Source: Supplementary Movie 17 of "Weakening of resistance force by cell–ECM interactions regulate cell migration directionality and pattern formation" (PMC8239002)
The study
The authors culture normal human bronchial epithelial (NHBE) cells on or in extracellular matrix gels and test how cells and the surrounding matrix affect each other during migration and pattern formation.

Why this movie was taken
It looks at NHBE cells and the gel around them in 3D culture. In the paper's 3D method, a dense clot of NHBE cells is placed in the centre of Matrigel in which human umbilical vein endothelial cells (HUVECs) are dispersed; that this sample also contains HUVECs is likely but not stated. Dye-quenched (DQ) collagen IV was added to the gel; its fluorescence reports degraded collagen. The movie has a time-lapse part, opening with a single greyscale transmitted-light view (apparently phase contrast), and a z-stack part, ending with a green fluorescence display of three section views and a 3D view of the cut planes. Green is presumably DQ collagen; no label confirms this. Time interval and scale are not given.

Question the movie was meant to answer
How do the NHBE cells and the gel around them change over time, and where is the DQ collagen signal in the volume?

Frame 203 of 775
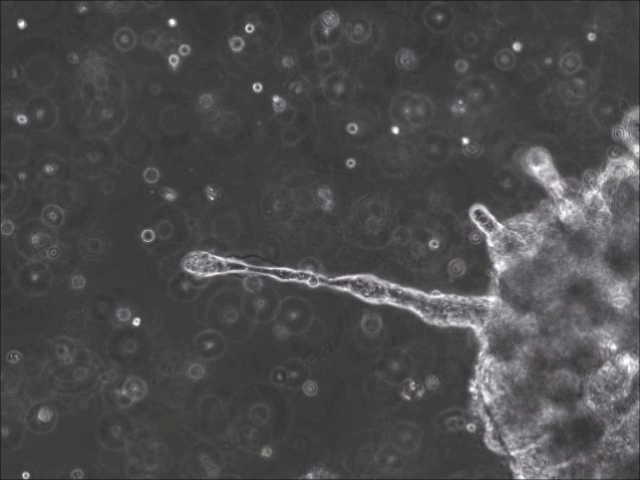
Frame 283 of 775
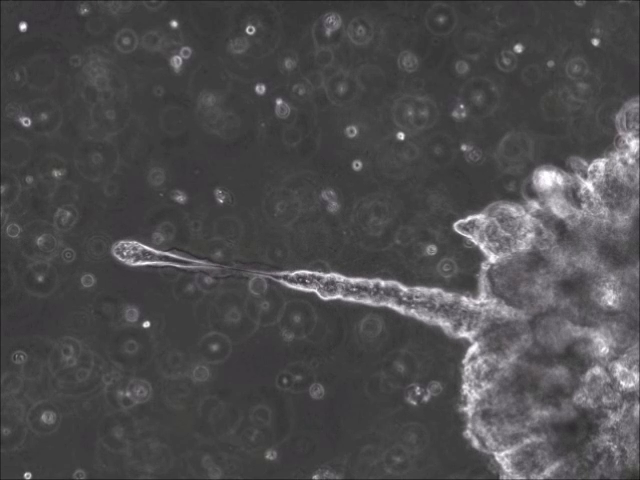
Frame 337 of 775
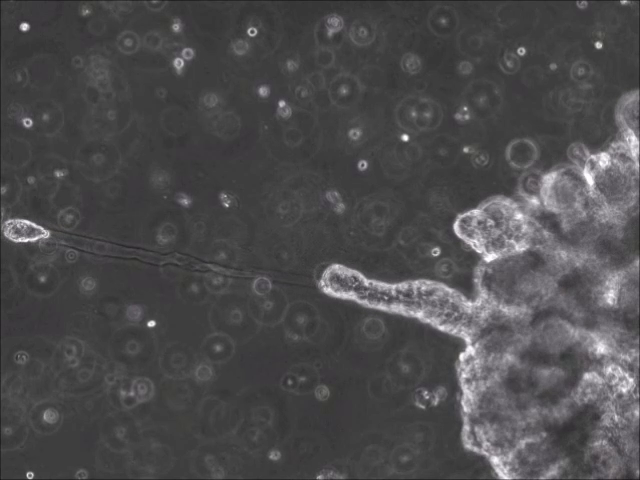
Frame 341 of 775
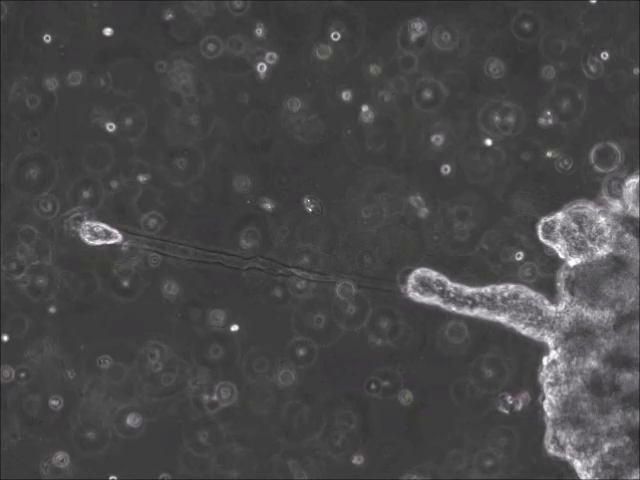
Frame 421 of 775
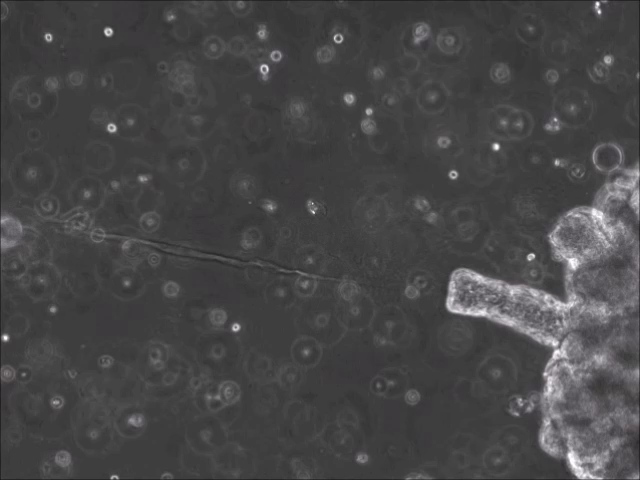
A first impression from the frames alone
A cell-made link breaks and the gel recoils in both directions, a natural tension-release experiment. Seen: the neck between leader and followers thins to threads and parts between frames 303 and 305. Per the notes, round bodies ahead of the leader spring outward by about a third of their earlier clotward shift, while bodies beside the column jump clotward. Established: sudden opposite displacements after a cut are the standard sign of stored tension, as in laser ablation. Inference: the threads carried load between a gel-gripping leader and a contracting column, and the unrecovered two thirds or so of the shift may be plastic or still actively held. Spontaneous rupture in 3D with markers on both sides could give the elastic and lasting parts of matrix strain without any intervention.

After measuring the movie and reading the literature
Gel springs back when leader cell breaks free
In one recorded event, when the last link between a leading airway cell and the cells behind it parted, 10 of 14 gel markers around the leader stopped creeping toward the cell clot and turned the other way, which suggests, but does not prove, that the link was under tension.

What is missing comes first. This is one event in one movie, with no second rupture, no neck cut, no myosin or force test, and no stress-free reference. None of these can be run here, so tension is an inference.

A leader cell at the tip of a bronchial branch advances away from its followers and draws the link into a thin neck. The neck is intact in frames 301 and 303, one exposure, and parted in 305. The leader's rear edge then snaps forward by 31 px, the column tip falls back in decelerating steps, and the leader travels about twice as fast as before.

The gel responds in the same interval. Of 14 round bodies ahead of or around the leader, 10 turn from clotward to outward motion after affine drift removal, and 9 do so with no drift removal at all. None of 6 beside the gap and none of 11 beside the column reverse; 3 of 33 remote bodies do. At other times at most 2 reverse. A stage shift or an early start, the first reader's refuters, are therefore rejected. Four of the 14 do not fit, and only five are individually far outside their own noise.

Gel beside the column is a weaker story. Six of 11 tracks speed up clotward, but so do 5 of 33 remote bodies, the members change with the drift reference, and three tracks are probably one or two bodies. 'Recoil in both directions' is shown for the two cell pieces and for gel near the leader, not for gel beside the column.

Tension release is the best reading. Its main rival is that the faster leader pushes or drags gel. Most bodies (7 of 11) move more in the first two steps than later, and two behind the leader's front also go outward, which favours release; body 49, passed by the leader, moves more later, which favours dragging. Both may contribute.

Separating elastic from lasting strain fails. Recovery by frame 337 is mostly 18-31%, the leader and clot are still active, and later drift depends on the reference.

The source paper reports that leader cells 'were shot out from the branch', and its authors told reviewers the leader behaviour matched earlier work. Nothing I read there, including Fig. 7, measures gel recoil. The nearest paper, on mammary branches, shows opposite recoil after laser cuts and only partial release. What is left as new is a spontaneous leader-follower break in Matrigel with gel turning outward around the leader, seen once.

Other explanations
1. The faster leader pushes or drags gel outward (about 17%). For: speed doubles in the same interval; bodies 16 and 42, above the axis, also move away from it (-0.49, -0.36 px); body 49, which the leader passes, keeps moving out; bodies 9 and 47 also move more late than early. Against: median steps are largest at once and fade while leader speed holds; 7 of 11 testable bodies move outward more in the first two steps than in steps 6-11; bodies 54 and 71, behind the front, also go outward early; sideways motion is small and not consistently away from the axis. A partial share is not excluded.

2. Stage shift, focus or codec (about 3%). For: a compressed movie, a refresh near frame 301, and a single -1.45 px jump of remote body 0. Against: 9 of 14 reverse with no drift removal versus 1 of 33 remote bodies.

3. Clot contraction or whole-field stretch (about 5% for the leader side, about 50% for gel beside the column). For: such a gradient dominates after frame 341. Against, leader side: it does not switch on at the break and is removed by the affine fit.

4. Active movement of marker cells: unlikely, since many reverse together in one interval.

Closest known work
NEAREST: PMC8115695 (opened; mammary organoid branches in collagen I). Same: branches pull gel in front toward themselves; laser ablation of the matrix ahead makes the branch snap back and the gel relax opposite to its earlier deformation; relaxation experiments release only a small fraction of the total. Differs: induced cut in the matrix, beads, many organoids. Left as new: a spontaneous break of a leader-follower neck, in Matrigel, with the gel around the leader turning outward; one event.

PMC6414652 (opened; slingshot migration). Same: spontaneous rear failure, matrix recoil with bead displacements forward and rearward, fast translation. Differs: single mesenchymal cells on synthetic fibres; cell-matrix rather than cell-cell failure.

PMC12410839 (opened). Same: spontaneous rupture of mostly single cells from an invading strand. Differs: microchannels; no gel strain in the passages read.

PMC6946139 (opened). Same: gel motion tracks sprout protrusion and retraction. Differs: relaxation by cytochalasin D.

PMC4306969 (opened by keyword only; an earlier NHBE branching paper, possibly one of the references 46/47). The words leader, detach, traction and pull gave only a reference-list hit. I could not confirm that it is reference 46, so that reference remains unchecked.

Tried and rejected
Translation-only drift removal left a far-field gradient, so I refitted with an affine field from 33 remote bodies; the leader-side result held (9, 11 and 10 of 14 for raw, translation and affine), the column-side result did not stay stable. Tracks linked across the 341 splice gave no reference-free lasting strain. Movie 16 gave no visible rupture. My earlier wording that all the well-tracked nearest bodies reverse is replaced by 10 of 14, and the claim that a peer-review word search found nothing is withdrawn. The first patch-flow map was too noisy for the gel.

